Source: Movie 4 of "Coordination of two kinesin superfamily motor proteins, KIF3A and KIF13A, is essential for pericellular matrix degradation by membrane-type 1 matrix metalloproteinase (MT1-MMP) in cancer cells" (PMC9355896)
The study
The authors ask which kinesins, motor proteins that move vesicles along microtubules, carry MT1-MMP in HT-1080 human fibrosarcoma cells, using siRNA knockdown, matrix degradation and invasion assays, and live imaging of tagged proteins.

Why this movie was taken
It is part of the live imaging of one candidate kinesin, KIF13A, near the surface attached to the matrix. A living HT-1080 cell on gelatin-coated glass expresses MT1-RFP (red, tagged MT1-MMP) and KIF13A-GFP (green); overlap looks yellow. There is no knockdown or drug. Top panel: TIRF microscopy, which shows fluorescence only close to the glass. Bottom panel: interference reflection microscopy (IRM) of the same field, in which darker areas mean closer contact with the substrate. The yellow box is enlarged at the upper right of each panel. The printed clock runs from 58.5 to 82.5 s over 19 frames (about 1.3 s apart; the legend says 3 s). Scale bar 10 µm.

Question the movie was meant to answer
How are MT1-MMP and KIF13A distributed near the substrate over time, and how does this relate to where the cell closely contacts it?

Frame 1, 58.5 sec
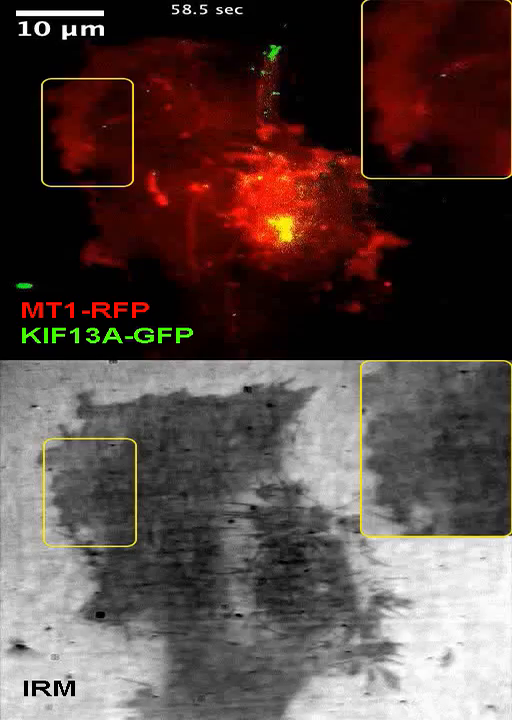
MT1-MMP is a membrane-anchored protease that lets HT-1080 cells cut the matrix beneath them. The cell continually internalises it and sends it back to the surface in vesicles carried along microtubules. KIF13A is a kinesin-3 motor that walks toward microtubule plus ends, which often lie near the cell periphery, and in other cells it moves recycling-endosome cargo. The experiment asks whether motor and protease share carriers near the gelatin, and whether these reach closely attached membrane.

At this moment MT1-MMP is spread dimly over much of the ventral surface, probably as a plasma membrane pool, with stronger streaks and patches in one lobe and along the scalloped margin in the box. KIF13A is far more restricted. It overlaps MT1-MMP in one intense cluster, perhaps crowded endosomes, though saturation hides individual carriers; other KIF13A puncta lie near the upper edge, where MT1-MMP is weak. In the box, a small punctum carrying both signals sits behind the margin, a candidate shared vesicle.

IRM shows broad close contact, interrupted by a pale strip where the membrane lifts away or two cells meet. The main cluster lies over close contact beside that strip, yet equally dark areas hold little MT1-MMP, so adhesion alone does not predict where the protease is. One frame cannot show transport.

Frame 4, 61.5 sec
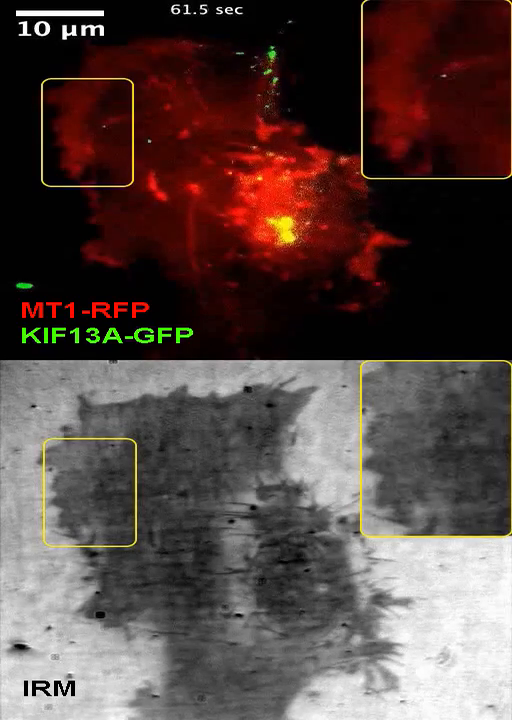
KIF13A carriers are rearranging fastest along the upper cell edge, while most of the MT1-MMP pool holds still. The dense KIF13A clump there has shrunk but persists, and several bright puncta are now strung below it along the concave side of the lamella, over or just inside closely attached membrane. Their alignment fits vesicles sharing a microtubule track, but they change too much between samples to follow individually, so direction is unknown, and some may simply be entering or leaving the TIRF layer. MT1-MMP remains weak there, so much of this KIF13A probably carries other cargo or little detectable protease.

One carrier does run: in the upper lobe a faint KIF13A punctum at the head of a dim MT1-MMP line advances about 1.4 µm toward the upper edge, roughly 0.5 µm per second. By contrast, the dual-labelled punctum in the box stays in place beside its faint MT1-MMP streak. Purified KIF13A dimers walk at about 1.5 µm per second (PMC9364601), so a running carrier should have travelled visibly in 3 s. The boxed one is probably paused, tethered or docked. The main shared cluster and contact outline barely change, so no protease delivery is evident yet.

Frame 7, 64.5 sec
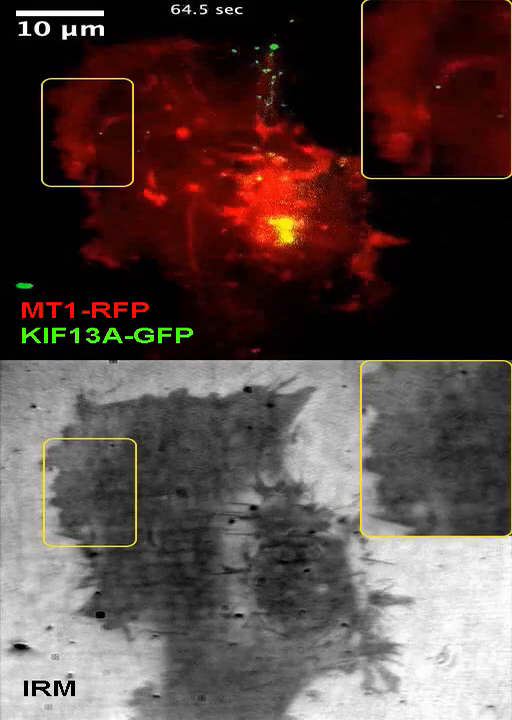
In the box, the shared carrier has begun to move, and it now looks like a tubule with KIF13A at its leading end. The dual-labelled punctum pauses until about 63 s, then advances a little under 1 µm toward the cell margin by 64.5 s, while the MT1-MMP streak behind it becomes a longer, curved line. Motors concentrated at the tip of a membrane tube, pulling it along a curved microtubule, would produce this shape; in other cells KIF13A helps form recycling-endosome tubules (PMC9081326). Alternatively, an existing tubule may be entering the TIRF layer. The tip remains over close contact, with no visible fusion.

Two contact sites are also starting to form. At the boxed margin and in the pale strip, small MT1-MMP patches begin to brighten while IRM darkens beneath them. The boxed patch starts while the tubule tip is still several micrometres away, and neither has clear KIF13A, so this tubule's arrival cannot have started them; membrane settling onto the gelatin could.

Elsewhere, a round MT1-MMP spot brightens and an elongated patch bends without obvious KIF13A, so other motors or depth changes may move some protease. The main shared cluster is stable.

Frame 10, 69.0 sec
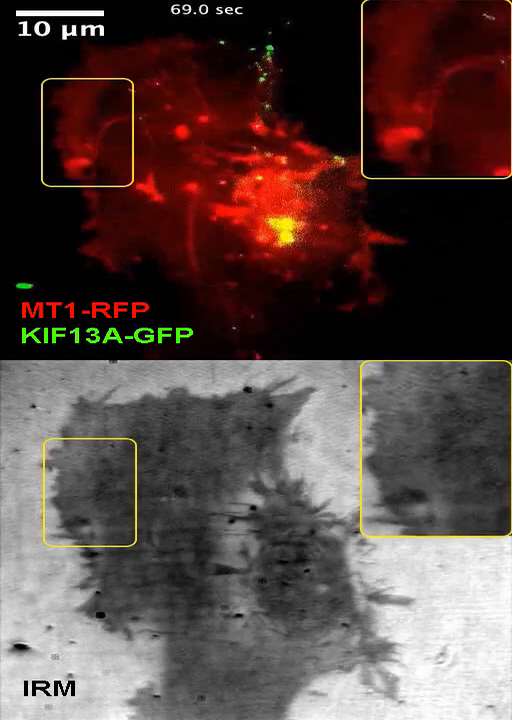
In the box, the KIF13A-tipped tubule reaches the inner edge of the margin just as MT1-MMP and close contact build up beside it. Between 64.5 and 66 s a KIF13A punctum, probably the same one, appears about 2 µm farther along the tubule's path, roughly 1.4 µm per second, which is near the speed of purified KIF13A (PMC9364601) and fits kinesin-driven pulling along a microtubule. It is gone by 67.5 s; the motor may have detached or left the TIRF layer. The MT1-MMP tubule lengthens behind it and by 69 s continues as a faint line toward the patch. Meanwhile further KIF13A puncta enter the box, one over the trailing part of the tubule.

The patch brightens steadily and IRM darkens beneath it. Delivery from the tubule could now add protease, but the patch was already growing before the tip arrived, and no fusion is visible. Membrane settling onto the gelatin would bring existing MT1-MMP into the TIRF layer and cause both changes.

The site in the pale strip behaves the same way without clear KIF13A: an MT1-MMP patch and a dark wedge in IRM grow together, the patch spreading by about 1 µm. On the far shoulder, a KIF13A spot overlapping MT1-MMP strengthens, while the main shared cluster stays put.

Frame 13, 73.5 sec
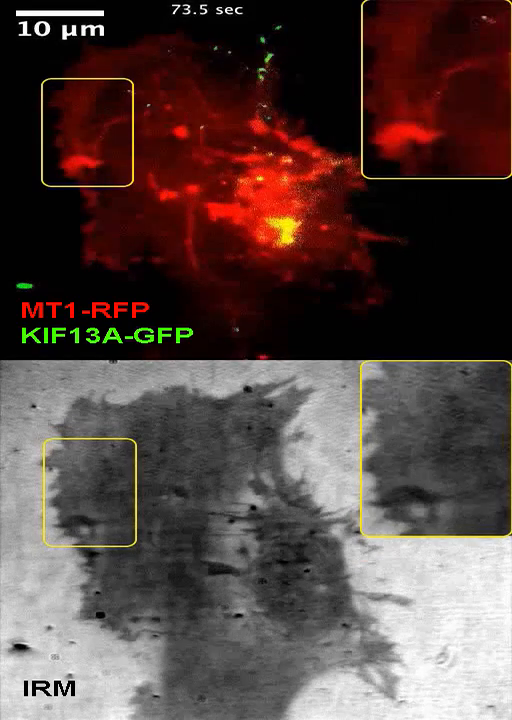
The margin in the box is now remodelling its contact, and MT1-MMP follows the new shape. The protease patch widens and brightens into a shallow arch, while the darkening beneath it becomes a dark arc over the pale spot that was already there, which turns paler again after 70.5 s. Membrane is therefore tightening onto the gelatin along the arc and probably lifting just beside it, perhaps as a fold or small protrusion. This close match favours settling membrane bringing MT1-MMP into the TIRF layer, although fusion could add more. The neighbouring tubule now runs on as a faint MT1-MMP line to the shoulder of the arch, at least in projection, and weak KIF13A reappears along it, about 2 µm from the arch, at 70.5 and 73.5 s. No fusion is visible, and the patch itself has no clear KIF13A.

Elsewhere, a second tubule starts. A KIF13A punctum at the edge of an MT1-MMP patch at 70.5 s has moved about 1.6 µm toward the upper edge by 73.5 s, with an MT1-MMP streak about 2 µm long behind it, which supports motor-tipped tubules as a recurring carrier form. The wedge in the pale strip keeps growing, the shoulder KIF13A spot disperses and the main shared cluster persists.

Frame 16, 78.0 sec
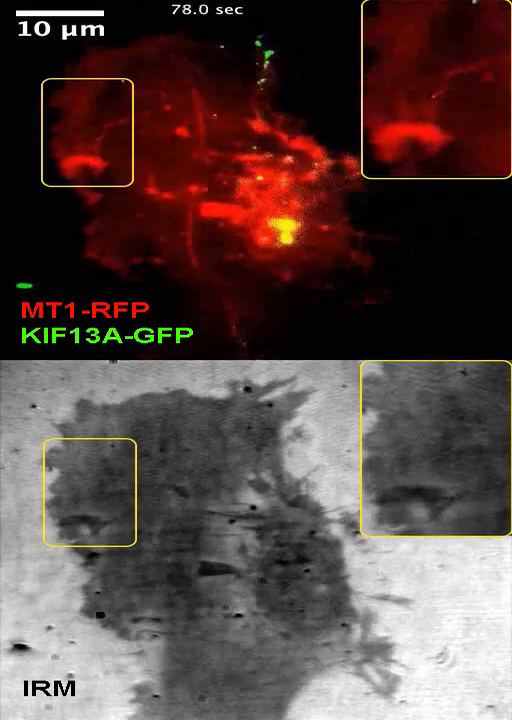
The cell is now pulling MT1-MMP tubules outward, with KIF13A at their tips. The second streak extends at least 4 µm toward the upper edge at roughly 1 µm per second. Its KIF13A punctum leads at least until 76.5 s. Such steady growth favours kinesin pulling along a microtubule over simple entry into the TIRF layer. A fainter MT1-MMP line forms behind KIF13A heading the opposite way, into the lower extension: a nearly stationary KIF13A spot there splits at about 75 s, one part staying and the other advancing over 1 µm by 78 s. Neither tubule visibly fuses, so the movie shows transport rather than delivery.

MT1-MMP also follows attachment without obvious KIF13A. The boxed arch and its dark contact widen together. The nearby tubule bears a faint KIF13A spot about 2 µm from the arch, but its MT1-MMP line continues past that spot to the arch shoulder, so the two meet in projection without proof that their membranes join. In the pale strip, the MT1-MMP patch and matching dark wedge lengthen together by a little under 1 µm; on the opposite side, a thin protrusion loses both signals. Contact probably shapes these changes partly by bringing membrane into the TIRF layer.

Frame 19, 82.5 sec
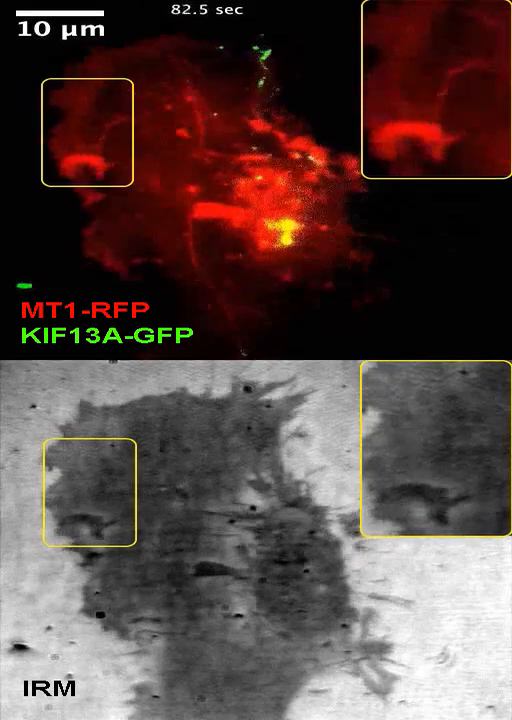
Outward pulling of both tubules has slowed, and the one entering the lower extension now looks like part of a longer membrane track. By 81 s its faint line joins an MT1-MMP streak beside the pale strip, forming one curve more than 15 µm long. The KIF13A at its far end dims from view at 81 s, and by 82.5 s a KIF13A spot lies about 1 µm beyond the 78 s position, slower than in the previous interval. The tubule running to the upper edge also keeps faint KIF13A at its tip but advances well under 1 µm from 79.5 to 82.5 s. The motors may be stalling, tethered or running out of microtubule; better alignment within the TIRF layer could also reveal the long connection without growth.

Attachment and MT1-MMP keep changing together. The boxed arch gains a downward limb by 79.5 s, matched by dark contact in IRM, and then holds its size; the central wedge lengthens slightly in both signals. The nearby tubule's faint line still runs to the arch, with no visible fusion.

Irregular MT1-MMP patches beside the pale strip shift and fade without obvious KIF13A. Overall, KIF13A marks some protease carriers, whereas local contact better predicts the arch and wedge; delivery by KIF13A remains unproven.

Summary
HT-1080 cells recycle MT1-MMP between endosomes and the surface, and kinesins can carry it outward along microtubules. Here MT1-MMP occupied a broad ventral pool, probably plasma membrane, plus patches and tubules. KIF13A was confined to one persistent shared cluster, upper-edge puncta and a few small carriers. A dual-labelled carrier in the box paused until about 63 s, then advanced with an MT1-MMP tubule behind it; KIF13A reached the inner edge of the margin at 66 s and was gone by 67.5 s. From 70.5 s a second KIF13A-tipped tubule started toward the upper edge, extending at least 4 µm between 73.5 and 78 s, while a third entered the lower extension after 75 s; both slowed by 82.5 s. Speeds near 1 µm per second by the printed clock fit kinesin pulling. Meanwhile, two sites gained MT1-MMP and close contact together from about 63–64.5 s: the boxed patch, which became an arch by 73.5 s and grew a limb by 79.5 s, and a wedge in the pale strip.

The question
The movie answers partly. MT1-MMP is widespread near the substrate, whereas KIF13A is sparse and overlaps it mainly in the persistent cluster and at some tubule tips (58.5–66 and 70.5–82.5 s). Many upper-edge KIF13A puncta carry little visible MT1-MMP. Contact does not predict MT1-MMP everywhere, since similarly dark areas differ in protease at 58.5 s. Locally, however, the arch and wedge track contact closely (64.5–82.5 s), without clear KIF13A inside them. The boxed patch began before the tubule tip reached the margin, so that arrival cannot have started it; the tubule later ran to the arch in projection, but no fusion is visible. Co-transport is therefore supported, while KIF13A-driven delivery to contacts is not shown, and TIRF brightening may partly reflect membrane settling.

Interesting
First, the boxed contact forms an arch over a pale spot already present at the start, with MT1-MMP following it. The cell may be building a curved adhesion or folding its membrane; a degradative structure is only a guess. I am confident of the matching shapes, not their cause. Imaging a neutral membrane marker, actin, TKS5 and labelled gelatin would separate protease enrichment from membrane settling.

Second, the boxed tubule persists after its leading KIF13A disappears (67.5 s), and weak KIF13A returns partway along it from 70.5 s. The microtubule, another motor or membrane adhesion may hold it; tagged KIF13A in excess can itself stabilise long recycling tubules in HeLa cells (PMC9081326). Confidence is moderate, because KIF13A could have left the TIRF layer or become too dim. Labelled microtubules, brief depolymerisation and acute KIF13A inhibition could test this.

Third, upper-edge KIF13A puncta keep rearranging with little MT1-MMP, and one ran about 2 µm along that edge between 63 and 69 s. They may carry other cargo or accumulate at plus ends. The segregation is clear; its meaning is uncertain. Co-imaging transferrin receptor, RAB11 and EB3, with faster sampling, would distinguish these possibilities.

